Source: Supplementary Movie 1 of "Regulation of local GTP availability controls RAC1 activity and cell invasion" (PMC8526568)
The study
The authors use genetically encoded fluorescent sensors in cultured human cancer cells, together with biochemistry, to ask whether the supply of free GTP inside a living cell has any bearing on the small GTPase RAC1 and on cell invasion.

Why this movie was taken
It images two sensors in the same living cell. The cell is an MDA-MB-231 human breast cancer cell, plated sparsely on collagen-coated glass in serum to encourage motility; no drug is mentioned. It co-expresses a red/far-red FRET sensor of RAC1 activity and GEVAL30, a ratiometric sensor of free GTP that responds best around 30 µM. By the colour maps given, the left panel (magenta) is the RAC1 FRET index, displayed from 0.25 to 0.70, and the right panel ("red hot") is the GEVAL30 index, displayed from 0.45 to 0.85; in both, brighter means a higher index. Both are calculated ratio images, and pixels too dim to score were excluded. Frames are 1 min apart over 30 min (31 frames). No clock or scale bar is shown.

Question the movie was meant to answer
How are RAC1 activity and free GTP each distributed across a motile cell over time, and how do the two patterns compare?

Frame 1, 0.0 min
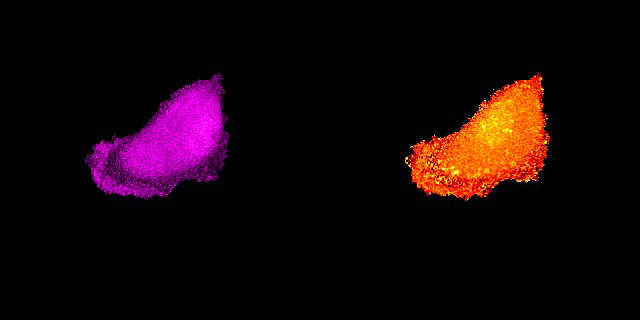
This breast cancer cell crawls by pushing out thin, actin-filled lamellipodia, and RAC1 is a main switch for that push. Exchange factors (GEFs) make RAC1 release GDP, free GTP binds in its place, and RAC1-GTP drives branched actin assembly through WAVE and Arp2/3; GTP hydrolysis, sped up by GAPs, turns it off. Because cellular GTP is usually put at 100-200 µM or more (PMC5473427), supply is commonly assumed not to limit this switch. The movie tests whether free GTP is instead uneven inside the cell, and whether its pattern follows RAC1 activity.

The cell is already spread and asymmetric, with a thick body tapering to a narrow tip at one end and a broad, ragged sheet at the other, probably a lamellipodium, though one frame cannot show which way it moves. The RAC1 index is highest across the body, falls in a band behind the sheet, and partly recovers along the sheet's outer rim. The GEVAL30 index shares this only coarsely: it is high in the body, lower and patchy in the band, and barely higher again in the sheet. Inside the body the two already differ, because GEVAL30 peaks in a patch near the centre whereas RAC1 peaks along one flank. Isolated extreme pixels in thin regions are probably ratio noise from weak signal, so only patterns that persist or move with the edge will be convincing.

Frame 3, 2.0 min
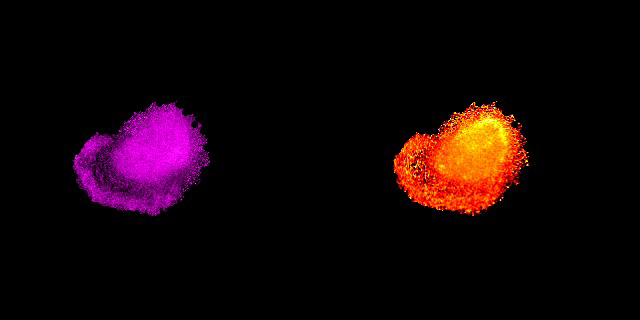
The cell is migrating toward its broad sheet, which confirms that sheet as the leading lamellipodium and the narrow tip as its tail. The front advances steadily in both minutes, whereas the tail shortens only slightly in the first and then collapses into the body in the second, leaving a rounded rear with a ragged fringe. That delay and sudden release suggest tension building against rear adhesions until they give way, probably driven by RhoA and myosin II, which neither sensor reports.

At the front, the RAC1 index keeps its pattern of a higher outer rim ahead of a low band, and the rim moves forward with the edge, as expected if RAC1 is sustaining protrusion there. GEVAL30 recovers only weakly in that rim. After retraction, GEVAL30 rises in an arc along the rear of the body, with no matching RAC1 arc. This may be a local rise in free GTP, but rapid movement between exposures could also distort the ratio, so it needs to persist.

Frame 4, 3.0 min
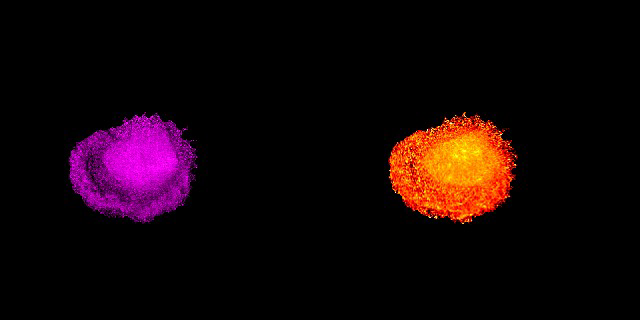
The cell is now carrying its body forward into the lamellipodium: the body shifts toward the front much farther than the leading edge advances, while the rear keeps withdrawing. The cell therefore becomes compact and nearly round, losing the notch between sheet and body. This is probably recoil and actomyosin contraction after the tail's release, with the spiky rear margin perhaps marking retraction fibres still held by old adhesions.

The rear GEVAL30 arc has gone, leaving a diffuse high across the body, which largely matches the high RAC1 index. Its brief life during the fastest movement favours a motion effect over a sustained GTP pool, though a short pulse remains possible. At the front, the RAC1 rim persists ahead of its low band and now continues farther along the cell's flank. GEVAL30 has risen modestly across much of the sheet, without a similarly sharp rim, so free GTP and RAC1 activity agree broadly here but not in fine detail.

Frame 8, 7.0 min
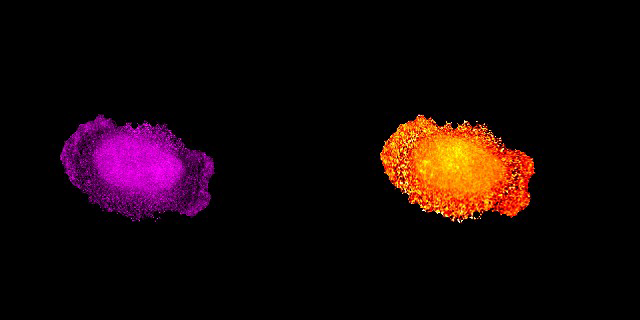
The cell is losing its single polarity: a second lamellipodium now grows from its former rear, opposite the original front. It begins as a small corner at about 4 min, then fans into a two-lobed sheet by 6-7 min. The old front still creeps forward, but the flank between them loses its RAC1 rim, turns ragged and draws in. The body lengthens between the two fronts, probably because they pull against each other or compete for membrane and actin.

The new sheet arises where the flank's RAC1 rim had already reached at 3 min, so local RAC1 activity may have primed it, and it develops the same low band behind a higher rim. GEVAL30 is lower there than in the old front, and by 7 min it too dips behind the edge and partly recovers outward. The patterns thus parallel each other within the new sheet, but protrusion can begin without conspicuously high free GTP, at least within this noisy ratio.

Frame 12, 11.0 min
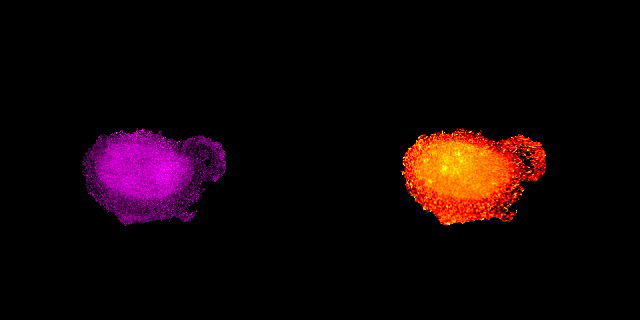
The cell is reversing polarity: its original front collapses while protrusion continues from the former rear. The old sheet still has its RAC1 rim at 8 min, turns ragged by 9 min as the rim fades, and is drawn in to a narrow margin by 11 min. The body drifts only slightly toward the new side, so this is mainly withdrawal of a losing front, probably through weaker Arp2/3 assembly and RhoA-myosin contraction.

The new front is itself being pruned. One lobe extends outward and keeps a RAC1 rim around a hollow, while the other shrinks to a hook and the adjoining flank pushes out a short sheet. The gaps probably mark cytoplasm too thin to score.

GEVAL30 also dips behind the new lobe's rim, but stays low relative to the body. The old front retracted despite a higher index than the new one (about 0.63 against 0.59 at 8-9 min), so high local GTP does not by itself sustain protrusion. At 10 min GEVAL30 jumps for one frame in the body and by a similar amount around the whole margin, old and new fronts alike, with no RAC1 jump; such a cell-wide flicker is probably a measurement effect, not GTP rising at the retracting edge. Small GEVAL30 puncta in the body lack RAC1 counterparts, and may be vesicles.

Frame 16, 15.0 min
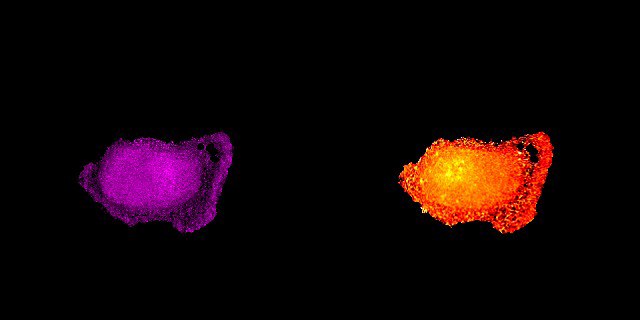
The cell is consolidating its new front. The hook that seemed to be pruned at 11 min instead regrows into a lobe by 12-13 min, while the other lobe thins and becomes riddled with gaps. Around 14 min the sheet spans the notch between them, and by 15 min one broad lamellipodium is advancing. This probably reflects spreading Arp2/3-driven actin assembly, because a RAC1 rim now runs along the joined edge ahead of the low band. The rounded gaps could be thin cytoplasm or fluid-filled vacuoles.

The reversal is incomplete: a small lobe appears at the old front by 13 min, gains a RAC1 rim and persists, so that end can still protrude.

GEVAL30 also recovers along the joined edge, from about 0.56 in the band to 0.59, as RAC1 goes from 0.35 to 0.45. The GEVAL30 recovery is no larger than in the single lobe at 11 min, but it now follows the RAC1 rim along the whole front, still below the body. Inside the body they differ: GEVAL30 peaks toward the old front, whereas RAC1 has an equally distinct peak toward the new one, about a fifth of the cell's length away, where GEVAL30 is slightly below the body average.

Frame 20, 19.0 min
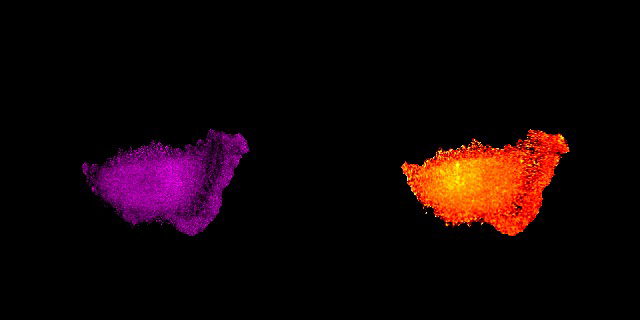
The cell is settling into its reversed polarity, with the new lamellipodium as its front and the old front becoming a tail. The small lobe there, which I read at 15 min as continuing protrusion, pinches to a knob at 16 min and shrinks to a narrow, ragged tip by 19 min, while the body tapers toward it. The flanks turn spiky, probably as they retract under actomyosin tension.

The new front gains little ground along its middle; its advance is concentrated in one corner, which pushes out a spur at 19 min. The sheet's large gaps fill by 17 min, perhaps as cytoplasm flows in, though a scoring threshold could also produce this.

The RAC1 rim and low band persist, and RAC1 in the body is highest on the side facing the new front. GEVAL30 repeats the rim and band, but its band is shallower by 19 min and its brightest patch remains rearward. The two patterns therefore agree at the front but not within the body. GEVAL30's bright spot on the spur is so far a single-frame signal.

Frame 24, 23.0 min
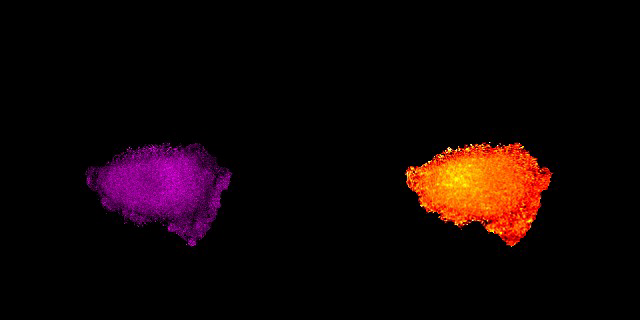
The cell's new front falters: much of the lamellipodium withdraws toward a body that barely moves, so the settled polarity I described at 19 min was premature. The spur goes first, by 20 min, and its GEVAL30 spot largely goes with it. The adjoining corner then draws in through 22 min, while the opposite lobe holds. Protrusion there probably lost Arp2/3 support or firm adhesion, letting retrograde flow and myosin pull the sheet back.

RAC1 fits this locally: its index falls step by step in the withdrawing corner from 19 to 22 min, but holds in the surviving lobe. By 23 min that lobe narrows to an extending point, a small knob emerges, and the sheet between them refills with a RAC1 rim, suggesting renewed protrusion.

GEVAL30 does not follow that decline. In the corner it stays near 0.59 through 21 min while RAC1 drops; its low, patchy appearance at 22 min lasts one frame, and the index dips around the rest of the margin and in the body too. The corner therefore withdraws as RAC1 activity falls, without a preceding loss of free GTP that this noisy ratio can detect. Within the body, the mismatch persists: GEVAL30 peaks rearward, RAC1 nearer the front.

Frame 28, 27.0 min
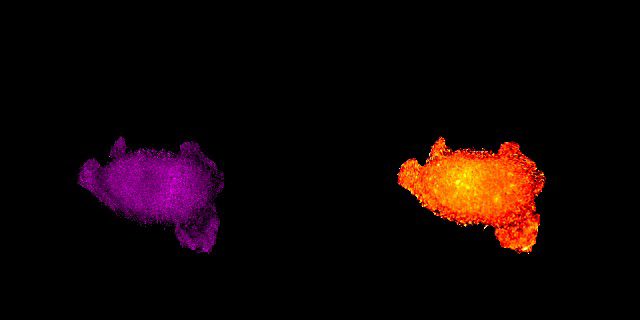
The cell is breaking its single front into several competing protrusions. The refilled sheet I took for renewed protrusion at 23 min is notched by 25 min, so it did not last, while the pointed lobe beside it broadens into a pad and pushes outward. At 26 min the tail tip, which I had read as settled, swells into a lobe, and a finger and a blunt lobe emerge from one flank. The blunt lobe widens by 27 min as the front knob draws in. Probably local RAC1-Arp2/3 activation is arising at many sites, with none strong enough to suppress the others.

Each new lobe carries a moderate RAC1 index, and the large pad has a rim around a low interior and neck. GEVAL30 repeats this broadly: its brighter outer margin on the pad lasts through 26-27 min, more convincing than the earlier single-frame spots. Yet these lobes stay below the body, where GEVAL30 still peaks rearward and RAC1 nearer the pad. Parallel patterns at edges do not show that GTP drives RAC1.

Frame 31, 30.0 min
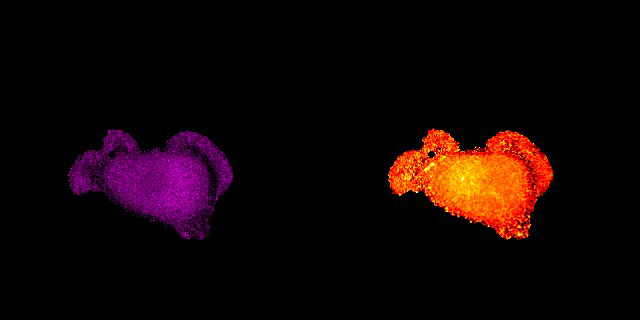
The cell is resolving its competing protrusions into two opposed fronts. The blunt flank lobe widens while a second lobe grows from the adjoining front edge, and between 29 and 30 min they join into one crescent-shaped lamellipodium. The pad that looked strongest at 27 min meanwhile shrinks to a ragged stub. At the tail end, the swollen tip and neighbouring finger both fan out and merge at their bases around a small gap. Probably RAC1-Arp2/3 activity spreads between neighbouring sites as limited actin or membrane is diverted from the pad.

The crescent repeats the shared pattern seen along the joined front at 15 min, and about as clearly: both indices drop in a band beside the body and recover outward, although thin, weak-signal cytoplasm could deepen that band. The match is not complete. The tail-side lobes and the crescent have the same mean RAC1 index (about 0.37), yet GEVAL30 is higher in the tail-side lobes (0.61 against 0.59), with streaks at their base where RAC1 is low. Inside the body the two now oppose each other, with GEVAL30 peaking rearward where RAC1 is relatively low. Free GTP and RAC1 activity thus look patterned together within a protrusion, but equal RAC1 activity does not require equal free GTP, and neither is shown to lead.

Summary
RAC1-GTP drives Arp2/3-branched actin and so lamellipodia. RAC1 loads GTP when exchange factors release its GDP. At 0-2 min the cell crawled toward a broad lamellipodium with a raised RAC1 rim ahead of a low band. Its tail then collapsed, and by 3 min it was compact and nearly round. A second front grew from the former rear at 4-7 min, the original front withdrew by 11 min, and a joined lamellipodium advanced on the new side by 15 min.

This reversal did not last. The new front retracted in part at 20-23 min, and from 26 min several lobes competed, leaving a crescent and paired tail-side lobes by 30 min. RAC1 rims usually accompanied protrusion and faded during withdrawal, as in fibroblasts, where edge-proximal Rac1 switches off on retraction (PMC4766498). GEVAL30 often showed a weaker version of the same band and rim, with its highest index in the body. Tail recoil and flank withdrawal probably reflect RhoA-myosin contraction, which was not imaged.

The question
The movie answers this partly. Both indices are uneven and change as the cell moves. Both are high in the body, drop behind protruding edges and often recover outward, most clearly at 15-17 and 30 min. Free GTP therefore appears non-uniform and broadly parallels RAC1 activity in lamellipodia. Their strong whole-cell correlation (0.7-0.9) largely reflects thick body against thin margin.

The match is incomplete. Within the body the two agree at 3-4 min (correlation about 0.6-0.7) but oppose each other by 30 min (about -0.55). The old front retracted at 8-11 min despite higher GEVAL30 than the new one, the corner withdrew at 19-22 min as RAC1 fell while GEVAL30 held until a one-frame, cell-wide dip, and at 30 min tail-side lobes exceed the crescent in GEVAL30 at equal RAC1. Thin cytoplasm, noise and motion can distort both ratios, and GEVAL30 also flickers cell-wide for single frames, as at 10, 16 and 22 min. One cell, without a GTP-insensitive control sensor or GTP manipulation, cannot show that GTP supply limits RAC1, or which leads.

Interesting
The GEVAL30 body peak is left behind when polarity reverses. It lies near the body's centre until about 7 min; by 15 min the body has extended toward the new front and the peak sits about a tenth of a cell length nearer the old one. The RAC1 peak lies on the later front's side even at 3 min, and late in the movie RAC1 is lowered at the GEVAL30 peak. The peak might follow the nucleus or organelles, or a GTP pool that does not repolarise. Confidence is high for the separation, low for its cause. Nuclear and organelle markers with a GTP-insensitive control sensor would test this.

The RAC1 index falls smoothly across the whole cell, in the body from about 0.63 to 0.48, while GEVAL30 stays near 0.65. RAC1 activity may decline without a matching GTP loss, but so steady a fall, unrelated to any change in polarity, could be photobleaching. I am confident of the fall, not its meaning. Bleaching controls and a RAC1-binding-dead sensor would help.

The second front arises opposite the first within minutes of tail release, where a RAC1 rim had already reached. Released tension may free that side to protrude. This is speculative from one event. Cutting tails by laser or locally activating RAC1, across many cells, would test it.

